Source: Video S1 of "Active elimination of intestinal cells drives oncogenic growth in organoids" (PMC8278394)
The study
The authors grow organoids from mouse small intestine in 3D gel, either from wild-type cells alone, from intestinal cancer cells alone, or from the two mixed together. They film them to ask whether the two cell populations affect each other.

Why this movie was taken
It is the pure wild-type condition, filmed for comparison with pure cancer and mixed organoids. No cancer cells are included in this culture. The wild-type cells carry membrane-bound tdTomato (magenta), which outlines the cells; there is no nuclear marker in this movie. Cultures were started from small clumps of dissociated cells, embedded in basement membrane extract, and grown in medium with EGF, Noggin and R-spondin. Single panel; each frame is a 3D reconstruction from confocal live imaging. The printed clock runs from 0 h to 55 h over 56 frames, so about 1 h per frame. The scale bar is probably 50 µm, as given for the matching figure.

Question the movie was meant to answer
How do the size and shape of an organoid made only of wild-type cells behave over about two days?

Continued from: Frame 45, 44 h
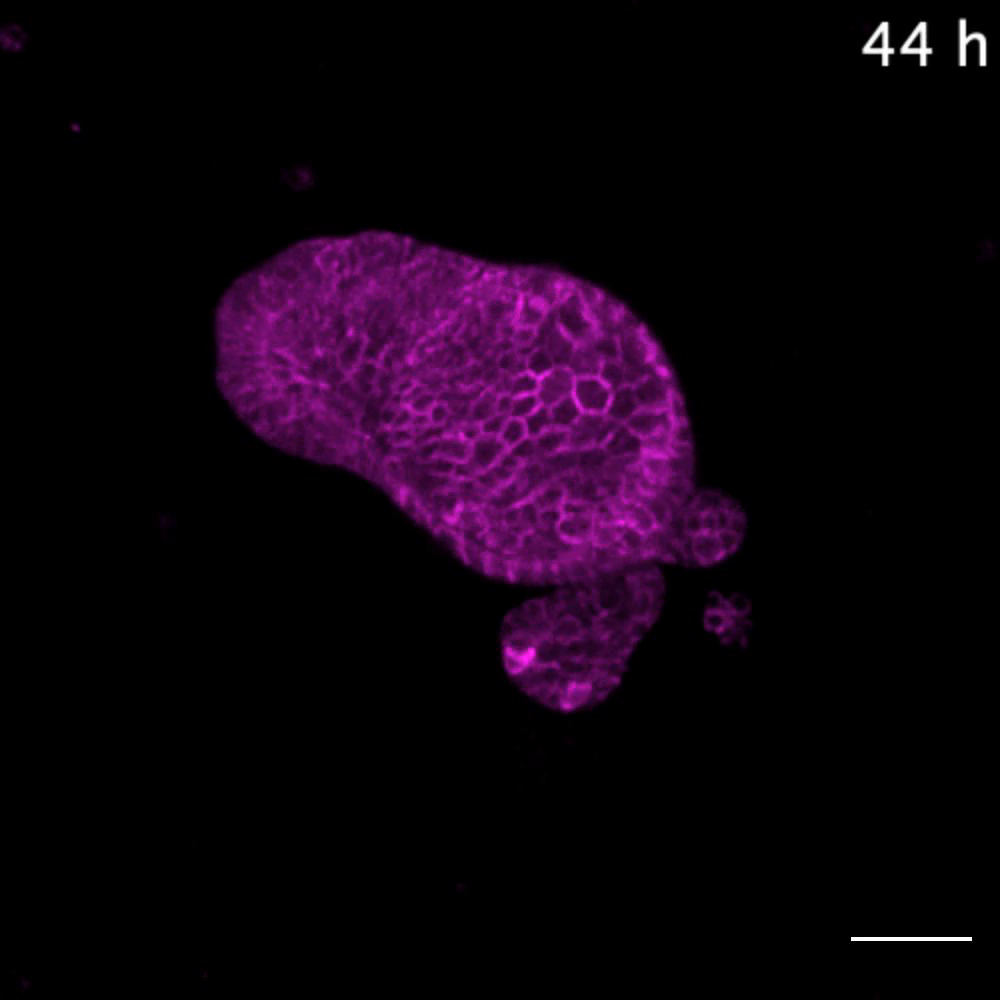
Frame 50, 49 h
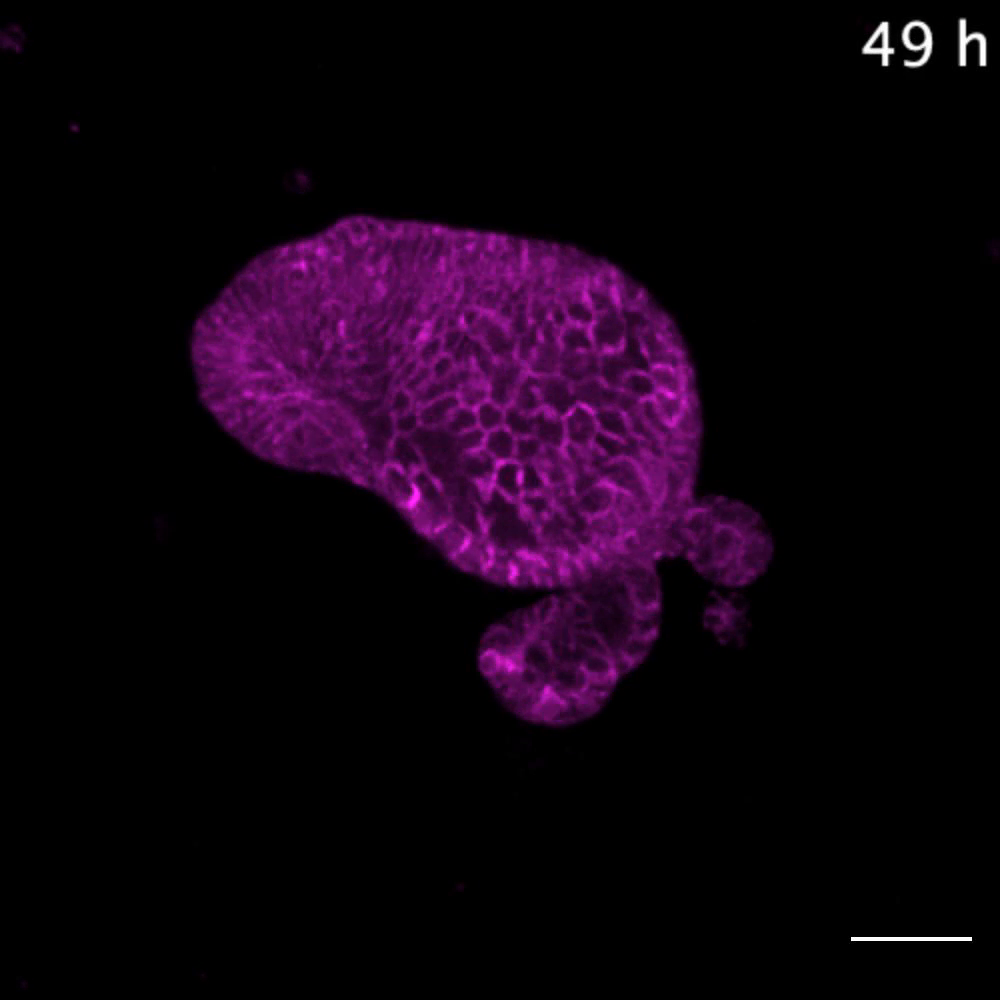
The wild-type organoid keeps growing at all three buds and in the body, its projected area rising about 3% an hour, faster than before. The third bud widens from about 33 to 37 µm and moves out roughly 10 µm while its neck stays narrow, as expected if its cells are dividing. The broad bud's tip advances about 10 µm with almost no debris drift, and its narrow cells still converge behind the tip. The small bud extends 5-10 µm; a dim interior bordered by cells in its stalk by 48-49 h suggests a lumen.

The body bulges roughly 10 µm along the flank opposite the notch, erasing that side's concavity. Thus the waist is not a constriction closing from both sides; local cell addition, lumen pressure or turning could fill it.

Broad polygonal cells reach nearer the waist from 46-47 h, weakening the earlier size gradient; enterocyte spreading or a shifted view could explain this. At 48 h a dark gap about 20 by 10 µm opens in the mosaic near the body's flank, edged by bright, wedge-shaped membrane. It could be a swollen secretory cell, a cell leaving the epithelium, or the lumen seen past the surface cells. The small bud's two bright cells persist, keeping Paneth identity plausible.

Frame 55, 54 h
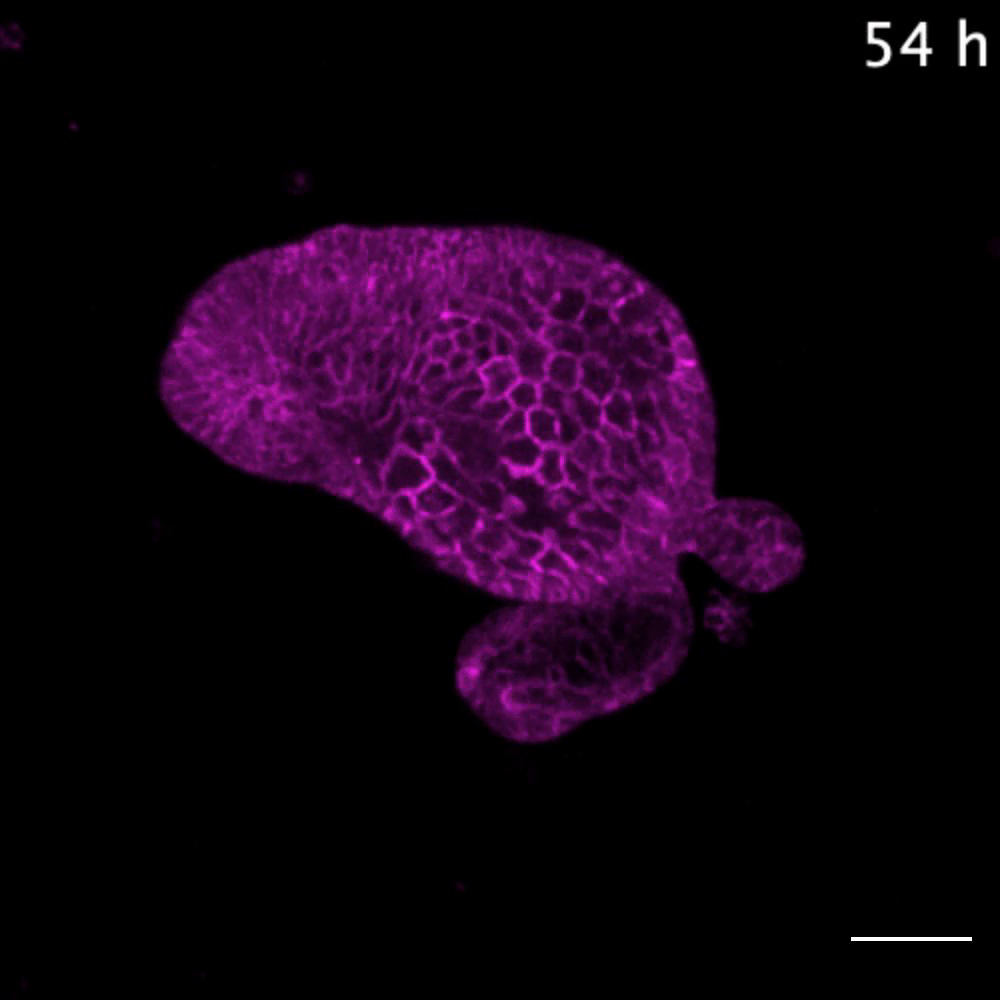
The wild-type organoid keeps growing without any sign of a plateau, its projected area still rising about 3% an hour. Its span from the broad bud's tip to the third bud increases from roughly 255 to 275 µm, against almost no debris drift. The broad bud advances about 12 µm. The third moves out 13 µm but barely widens, and the bulging body behind it accounts for part of that shift.

The small bud changes most: its bent stalk and tip become one oval sac, about 80 to 100 µm long, with a dim interior inside a cellular rim. This strengthens the lumen reading; division, fluid entry and some turning could all contribute. Its two bright cells remain about 2.5 to 3 times brighter than the rest of the bud, although one loses its compact shape at 54 h. Their persistence keeps Paneth identity plausible.

The dark gap in the body's mosaic stays open for all five hours. That is long for a hole left by one shed cell, so a large secretory cell or a view into the lumen is likelier. Small polygons reappear by 53-54 h near part of the waist, but cells up to 17 µm also lie nearby, so the crypt-to-villus size gradient is patchy at best. Overall, a smooth egg has become a three-budded epithelium, enlarging without cancer cells.

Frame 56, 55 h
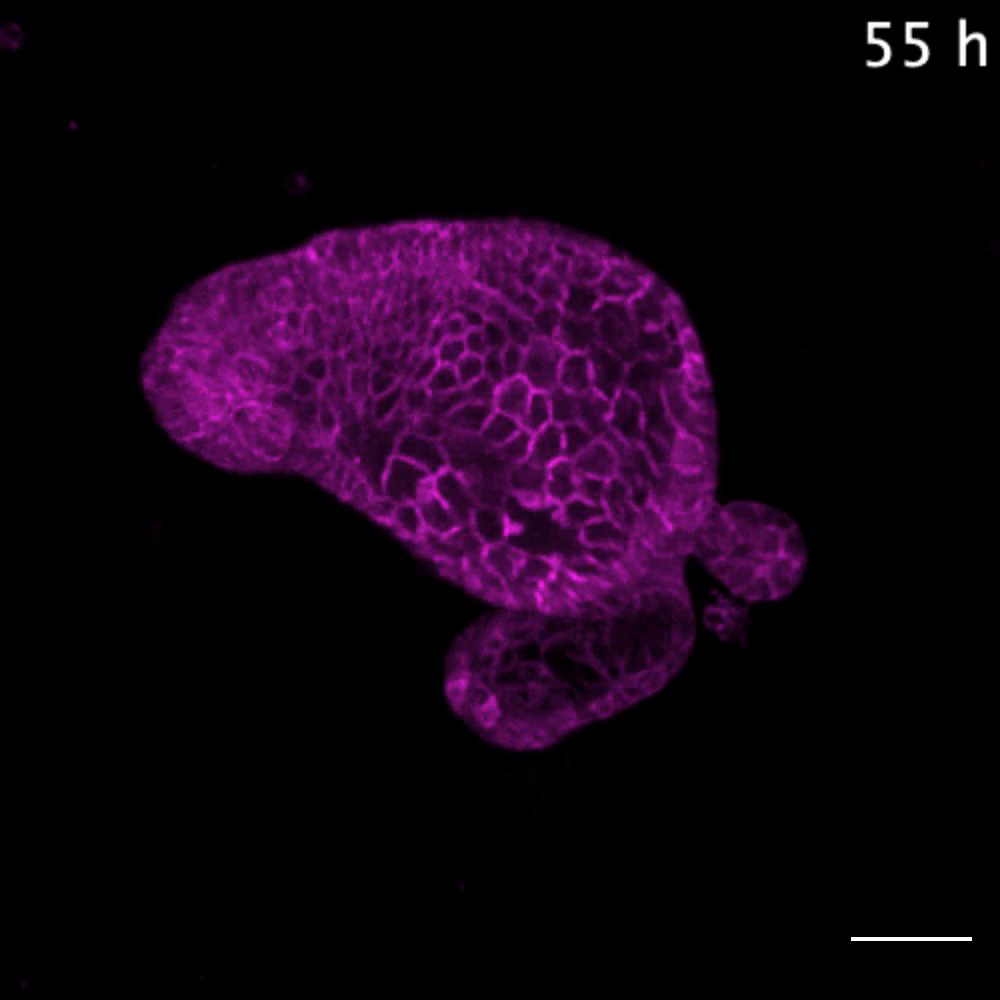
The wild-type organoid is still extending its buds in the final hour, and the broad bud elongates while it narrows. Its tip advances about 7 µm as its width behind the tip falls by roughly 5 µm, against almost no debris drift. The projected area grows over 5% in this hour, nearly twice the recent pace. Reshaping by cell rearrangement or contraction, or a slight turn, explains such a fast change better than an hour of division. The fan of cells gives way to overlapping outlines and an oval, membrane-bounded profile about 20 µm long. That could be a lumen fold or a cell group, so the apical focus is not stable in this view.

The small bud's tip moves out about 5 µm, and its dim interior persists. Its two bright cells stay distinct at the edge, so they have outlasted any division or rapid death; Paneth identity remains plausible but unproven. The dark gap in the body widens to about 23 by 15 µm and is still open. Small polygons extend from the waist toward the broad bud, but large cells remain beside them, so the size gradient stays patchy.

Over 55 h, wild-type cells alone sustained growth and budding, tripling the projected area with no plateau.

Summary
A small intestinal organoid is a closed epithelium whose size and shape depend on division, cell loss, lumen pressure and contraction. In other work, division is concentrated in crypt-like buds (PMC9708068), actomyosin-driven apical constriction and lumen osmotic forces shape them (PMC11999871), and the cells' descendants differentiate in the villus-like body between them.

This wild-type organoid began as a smooth egg, roughly 140 by 100 µm, and barely grew in the first 4 h. It then enlarged slowly, and a flank notch appeared by 12 h. The dim tip of the narrow end became a distinct lobe at 16 h and persisted as a bud. By 30 h the broad half had become a wide bud of columnar cells converging on a central focus, while membrane tdTomato outlined large polygonal cells in the body. A third bud was distinct by 37 h and necked by 44 h. The body also enlarged from then on, and the small bud became a sac with a probable lumen by 54 h. At 55 h the organoid spanned about 285 µm.

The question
The wild-type organoid grows and becomes more complex: its length doubles, its projected area rises roughly 3-fold, and a smooth egg becomes a body with three buds. Frames 0, 16, 30, 49 and 55 h show this. After an early spurt at 4-9 h, growth slows to about 1% of area an hour at 16-23 h, then speeds up to about 3% an hour by 44-54 h. It is uneven between regions, and shows no plateau or overall collapse.

The movie answers the question clearly for this organoid's outline, but only partly for wild-type organoids in general, because it follows one example. Turning can alter apparent shape, volume was not measured, and without nuclei the shares of division, cell loss and lumen filling remain unknown. In the companion movies, a cancer-only organoid also expands but stays a smooth sphere, and the wild-type patch in a mixed organoid shrinks. So sustained expansion is not special to wild-type cells here, whereas budding is; this rests on one example of each.

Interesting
1. Buds form in two ways. The broad half remodels into a bud with a wide base, whereas the two later buds grow from narrow necks. Different contraction, stem-cell number or lumen pressure could explain this. I am fairly sure of the shapes, unsure of the cause. Imaging myosin and Lgr5, and cutting the necks by laser, would test it.

2. Bright cells persist in the small bud. One wedge-shaped cell stands out from 28 h and a second from about 32 h, and both stay at the edge to the end. In other organoids, non-dividing cells at the crypt bottom are probably Paneth cells (PMC9708068), so these could be Paneth cells too; confidence is low to moderate, because cell identity was not marked. Lysozyme staining after filming, or a Paneth reporter, would test this.

3. Large polygonal cells spread across the body, and a gap opens among them. The mosaic occupies a patch at 30 h and most of the visible body later, suggesting enterocyte differentiation or stretching by the lumen. From 48 h a dark gap about 20 µm wide stays open near the flank; it may be a secretory cell or a view into the lumen. Confidence is moderate for the mosaic, since turning contributes, and low for the gap. A nuclear marker, enterocyte and mucin staining, and lumen puncture would separate these.

